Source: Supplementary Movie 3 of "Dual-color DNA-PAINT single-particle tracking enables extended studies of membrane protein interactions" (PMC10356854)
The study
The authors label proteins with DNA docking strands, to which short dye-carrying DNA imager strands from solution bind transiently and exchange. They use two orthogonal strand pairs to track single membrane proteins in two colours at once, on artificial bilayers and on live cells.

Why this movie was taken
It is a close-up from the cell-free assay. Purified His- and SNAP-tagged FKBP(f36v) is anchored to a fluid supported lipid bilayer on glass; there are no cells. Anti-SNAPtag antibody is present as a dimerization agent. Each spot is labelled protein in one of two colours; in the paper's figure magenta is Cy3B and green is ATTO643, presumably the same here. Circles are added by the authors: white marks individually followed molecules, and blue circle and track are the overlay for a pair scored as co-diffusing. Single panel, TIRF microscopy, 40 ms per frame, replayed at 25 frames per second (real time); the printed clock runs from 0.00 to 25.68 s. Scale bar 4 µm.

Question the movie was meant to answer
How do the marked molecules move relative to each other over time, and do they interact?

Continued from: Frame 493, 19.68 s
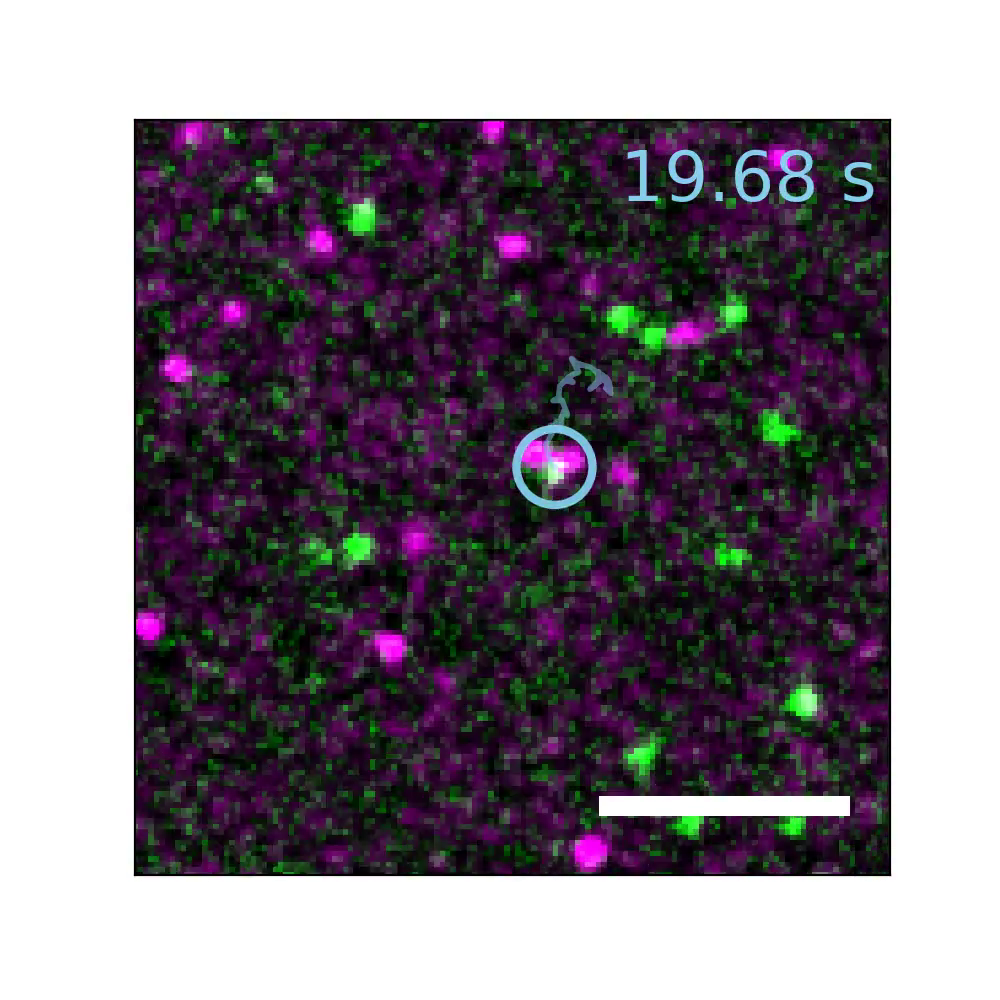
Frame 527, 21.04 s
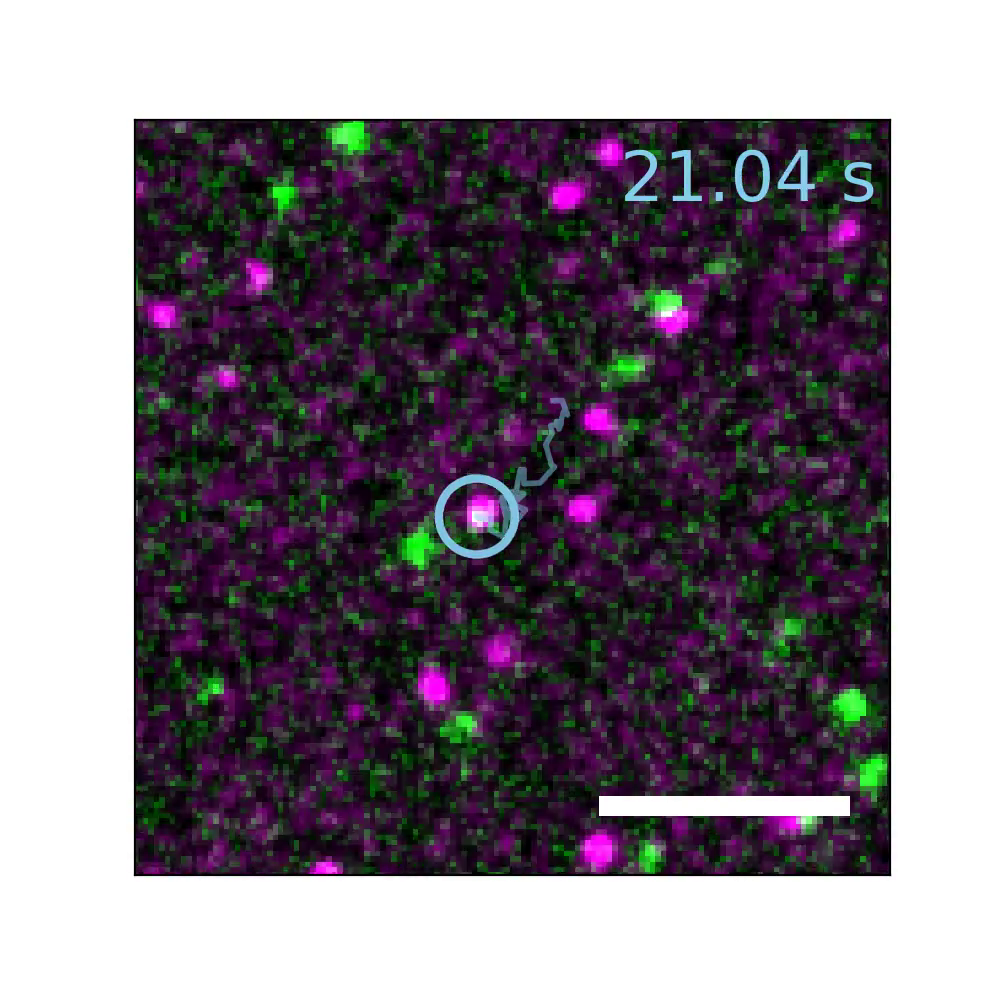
The probable antibody-bridged dimer carries its own Cy3B partner out of the crowd, about 18.6 s after co-diffusion was first scored. It moves roughly a micrometre by 20.16 s, with Cy3B and ATTO643 still overlapped, while two Cy3B neighbours lie about 0.8 and 1.2 µm away. This eases the ambiguity at 19.68 s: a Cy3B protein is paired with the ATTO643 protein, although a swap during the crowding cannot be excluded. The dimer then lingers until 20.64 s before taking another half-micrometre step, ending 1.45 µm from where it began. These unequal steps imply about 0.2 µm²/s, consistent with its earlier slow diffusion.

An ATTO643 protein comes within about a micrometre by 20.80 s but remains separate. What appears to be this same molecule moves only modestly from 20.16 s, so ATTO643 proteins without visible partners are not all fast.

Elsewhere, Cy3B and ATTO643 overlap at 19.92 and 20.32 s, lie about 1 µm apart at 20.64 s, then nearly touch again, fitting repeated encounters among several neighbours.

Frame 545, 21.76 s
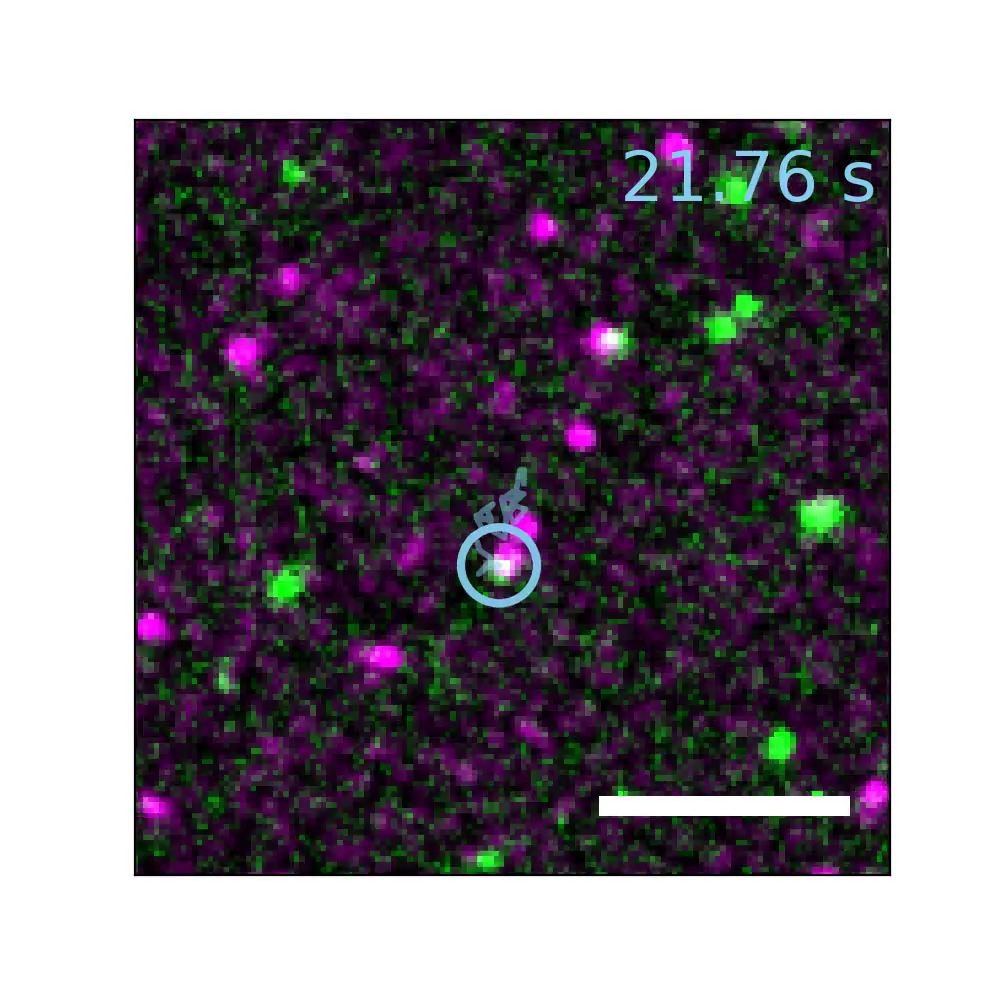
The probable antibody-bridged dimer remains paired about 19.3 s after co-diffusion was first scored. It hardly moves until 21.28 s, steps about half a micrometre by 21.44 s, then continues in smaller steps to end nearly 0.9 µm from its starting point. Cy3B and ATTO643 make this move together, supporting linkage again.

Neighbours behave independently of it. The adjacent ATTO643 protein diffuses from about 1.1 to more than 3 µm away, so it was not captured. A Cy3B protein instead approaches from about 1.6 µm and, by 21.76 s, almost abuts the dimer, making the Cy3B signal elongated. This is probably a passing encounter; both arms of the bridging antibody should already be occupied.

Elsewhere, the nearly touching Cy3B and ATTO643 proteins separate by about a micrometre or more by 21.28 s. An ATTO643 protein, not necessarily the same one, then overlaps the Cy3B protein at 21.44–21.52 s, shifts to about 0.4 µm away, and overlaps again at 21.76 s. A new capture is possible, but the contact is too brief to distinguish from repeated encounters.

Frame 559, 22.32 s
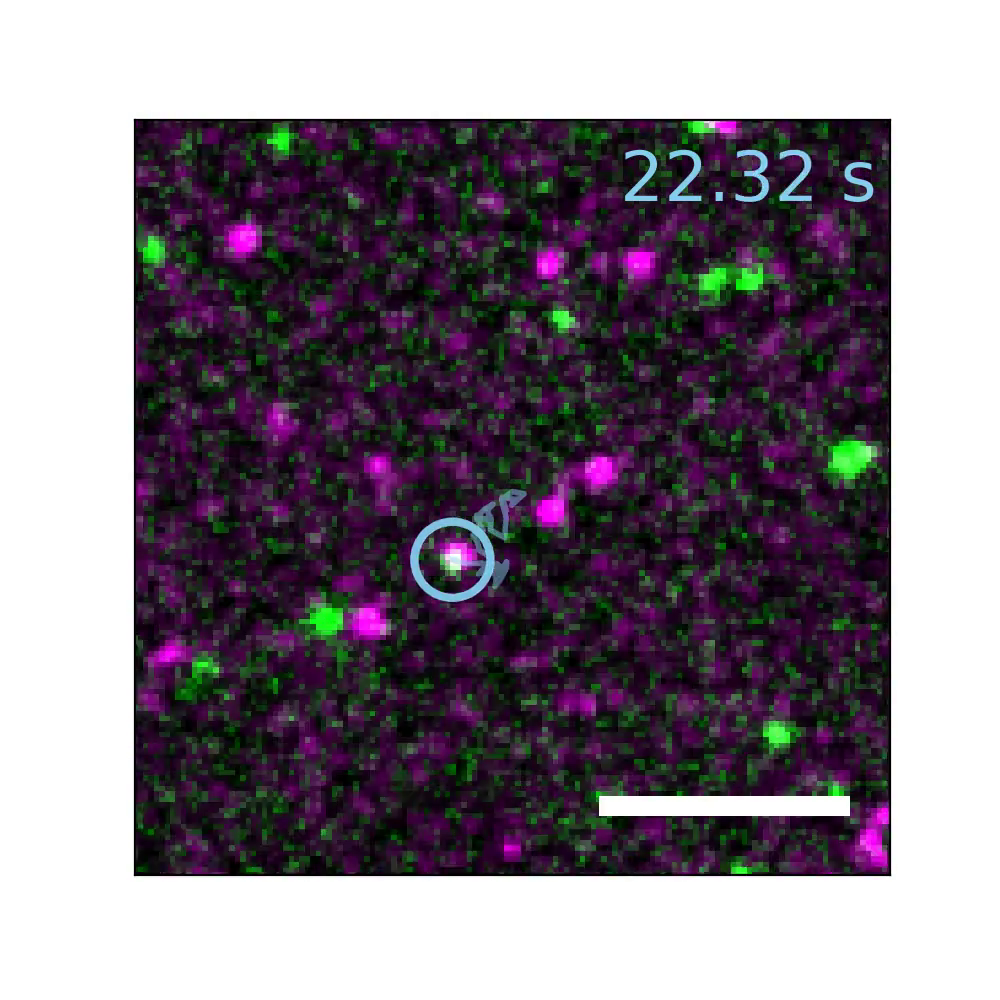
The probable antibody-bridged dimer leaves its Cy3B neighbour behind and stays paired about 19.9 s after co-diffusion was first scored. It scarcely moves until 22.08 s, then travels about 0.35 µm by 22.24 s and another half-micrometre by 22.32 s, with Cy3B and ATTO643 still overlapped. The Cy3B neighbour that had nearly abutted it does not follow: their gap opens from about 0.7 µm to 1.7 µm. This supports a passing encounter, as expected if both antibody arms are occupied, although a swap of Cy3B partners while the signals were close cannot be strictly excluded.

The unmarked Cy3B–ATTO643 overlap seen at 21.76 s was probably not a stable capture: its members are offset by about 0.3 µm at 21.92 s and likely more than a micrometre apart by 22.08 s.

Two ATTO643 proteins remain neighbours and both shift by roughly 0.6 µm overall, but their separation varies between about 0.4 and 0.9 µm. Those gaps exceed an antibody's reach, so a similar drift over half a second does not by itself show linkage.

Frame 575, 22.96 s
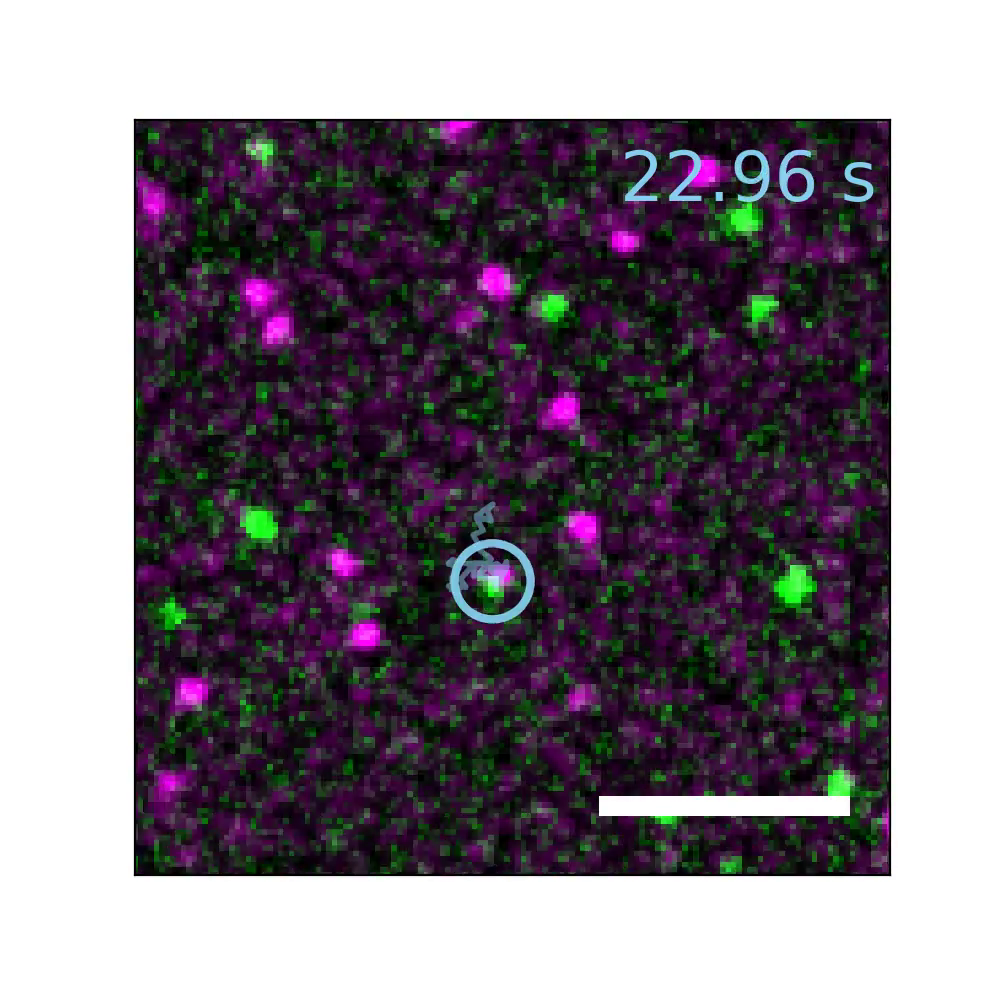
The probable antibody-bridged dimer stays paired about 20.6 s after co-diffusion was first scored, and both labelled proteins take another shared step. It barely moves by 22.40 s, shifts about half a micrometre by 22.56 s, then wanders in smaller steps to end 0.7 µm from its start, consistent with its earlier slow diffusion. At 22.96 s its Cy3B signal is at about two thirds of its usual brightness while ATTO643 is unchanged, fitting flicker or imager turnover on the Cy3B partner. The two signals lie about 0.2 µm apart, close to their usual scatter during pairing, so this is no sign of separation.

Unbridged neighbours drift apart over the same interval. A Cy3B and an ATTO643 protein open from 0.7 to about 2.4 µm, and that Cy3B protein comes within about 1.1 µm of the dimer before ending about 2.2 µm away. The two ATTO643 neighbours that had drifted similarly are now 1.4 µm apart, further evidence that they were not linked.

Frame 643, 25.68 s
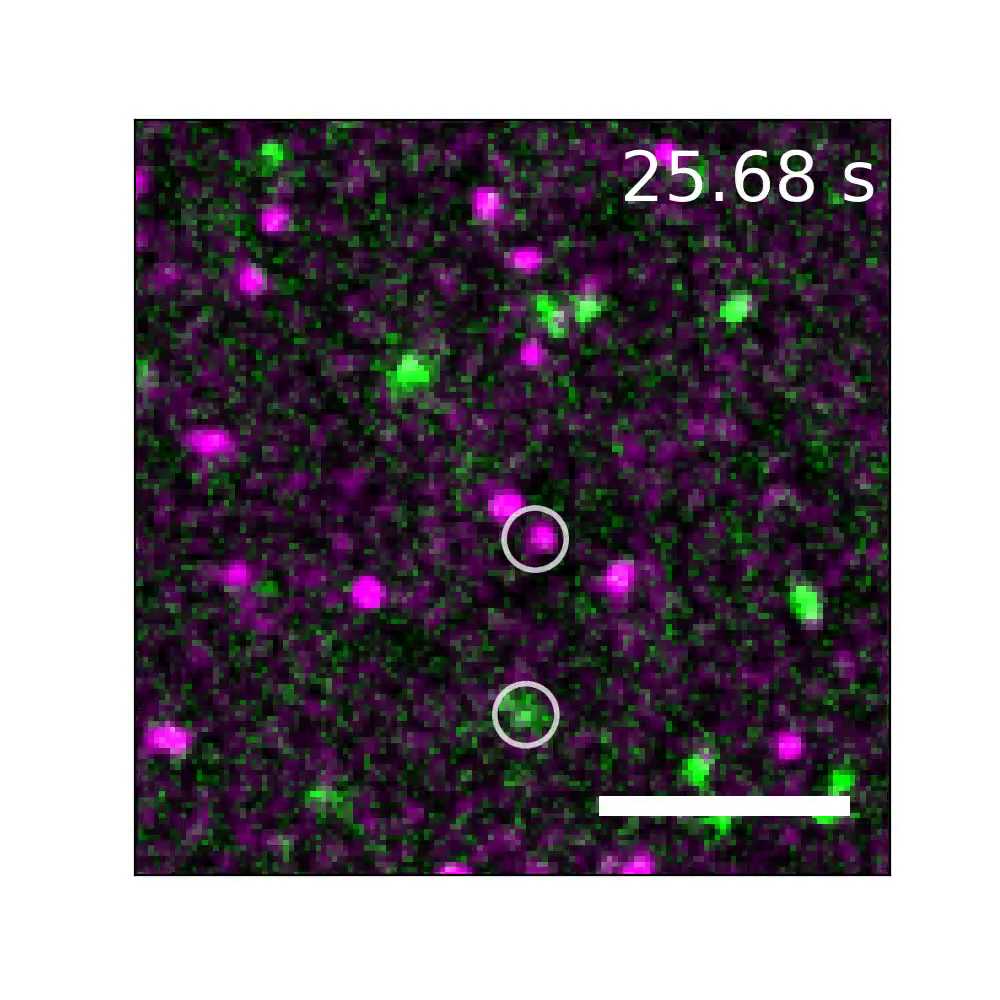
The probable antibody-bridged dimer comes apart after about 21 s of scored co-diffusion. Its Cy3B and ATTO643 signals are still superimposed at 23.52 s, but are 0.8 µm apart at 23.60 s and 1.1–1.2 µm apart from 23.68 to 23.84 s. The ATTO643 protein leaves first, while the Cy3B protein stays near the dimer's last position until 23.68 s. Most likely one antibody arm released its SNAP tag, since both proteins remain visible. The Cy3B protein is marked at every sampled time through the break, which makes tracking of the wrong neighbour unlikely.

The proteins soon re-encounter each other, closing to about 0.45 µm at 24.16 s, still well beyond an antibody's reach and without lasting overlap. They part to about 1.2 µm, stay within about 0.9 µm from 24.80 to 25.12 s, then diffuse to 2.8 µm apart. No recapture is evident.

The ATTO643 protein again moves farther, at about 0.5 µm²/s against about 0.35 for the Cy3B protein, but the two differ less than before pairing. Both are faster than the dimer's 0.15 µm²/s, as expected if pairing joined their drags. With some twenty steps each these rates are rough, and the ATTO643 protein is lost for about 0.2 s after 25.12 s, so its identity at the end is a little less certain.

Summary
His-tagged FKBP(f36v) proteins diffuse as single molecules in a fluid bilayer, and a two-armed anti-SNAPtag antibody can bridge two of them. Without cellular machinery, proteins meet only by random motion.

Up to about 2.3 s, a slow Cy3B-labelled protein (about 0.16 µm²/s) and a faster ATTO643-labelled protein (about 0.7 µm²/s) wander independently, mostly 1–3 µm apart, with a near miss at about 0.5 µm at 1.76–1.84 s. By 2.40 s their signals overlap. They then share displacements and reversals until 23.52 s, fitting capture by an antibody. The complex diffuses slowly, at about 0.15 µm²/s.

Cy3B nearly vanishes for moments while ATTO643 stays, at 11.04 and 11.20 s and again at 14.64 s, as gaps between imagers or blinking would produce. Additional Cy3B proteins merge with the pair's Cy3B signal at 5.1–5.6, 12.2–12.6, 15.36–15.60 and about 19.7 s, but a two-colour pair emerges from each encounter. Between 23.52 and 23.60 s the proteins part, most likely because an antibody arm let go. They approach to 0.45 µm at 24.16 s without rebinding and end 2.8 µm apart at 25.68 s.

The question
The marked molecules move independently, meet, travel together for about 21 s, then separate. The movie answers how they move clearly, and whether they interact only partly. Independent motion shows at 0.80–1.60 s, meeting at 2.40 s, shared steps at 4.48–4.64, 8.32–8.48 and 19.44–19.52 s, and separation at 23.52–23.60 s. Such long shared motion strongly supports a physical link: no other two-colour pair I could detect stays within 0.4 µm for more than about 0.8 s. It does not prove direct contact, because overlap is limited by diffraction, or that the antibody is the link, because the antibody is invisible and this movie has no antibody-free control. Cy3B dropouts and merging neighbours also leave a swap of the Cy3B partner possible.

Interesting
First, the Cy3B protein's slowness before pairing is not peculiar to it. Across this field nearly all Cy3B-labelled proteins diffuse at about 0.1–0.4 µm²/s, while ATTO643-labelled proteins fall into a slow group like them and a fast group near 0.6–1.5 µm²/s. In the paper's other bilayer movie of FKBP (Supplementary Movie 1), whose legend mentions no antibody, both labels mostly diffuse at about 0.8–1 µm²/s. Many slow proteins here may therefore already be held by antibody to same-colour or unlabelled partners, though a different bilayer preparation or a label-specific effect could also explain it. The dimer's 0.15 µm²/s is what adding the two partners' drags predicts. I am fairly sure of the mobility difference and unsure of its cause. Swapping the dyes, and comparing the same bilayer with and without antibody, would test this.

Second, the pair releases after about 21 s and does not visibly rebind despite coming within 0.45 µm. Afterwards both proteins move faster than the dimer, the Cy3B one at about twice its earlier speed. One arm may dissociate reversibly, or the free SNAP tag or arm may be taken by another molecule. One event gives little confidence. Lifetime distributions, antibody titration and a one-armed Fab control would help.

Third, Cy3B proteins lie 0.3–1 µm from the complex in about half of the samples, against about 37% for random positions, and almost continuously from about 6.4 to 12.4 s. This could be chance, since slow neighbours linger, or partner exchange or a slow membrane patch; I have low confidence that it is more than chance. Simulated diffusion at the measured density, and mapping a lipid dye's mobility, would test it.

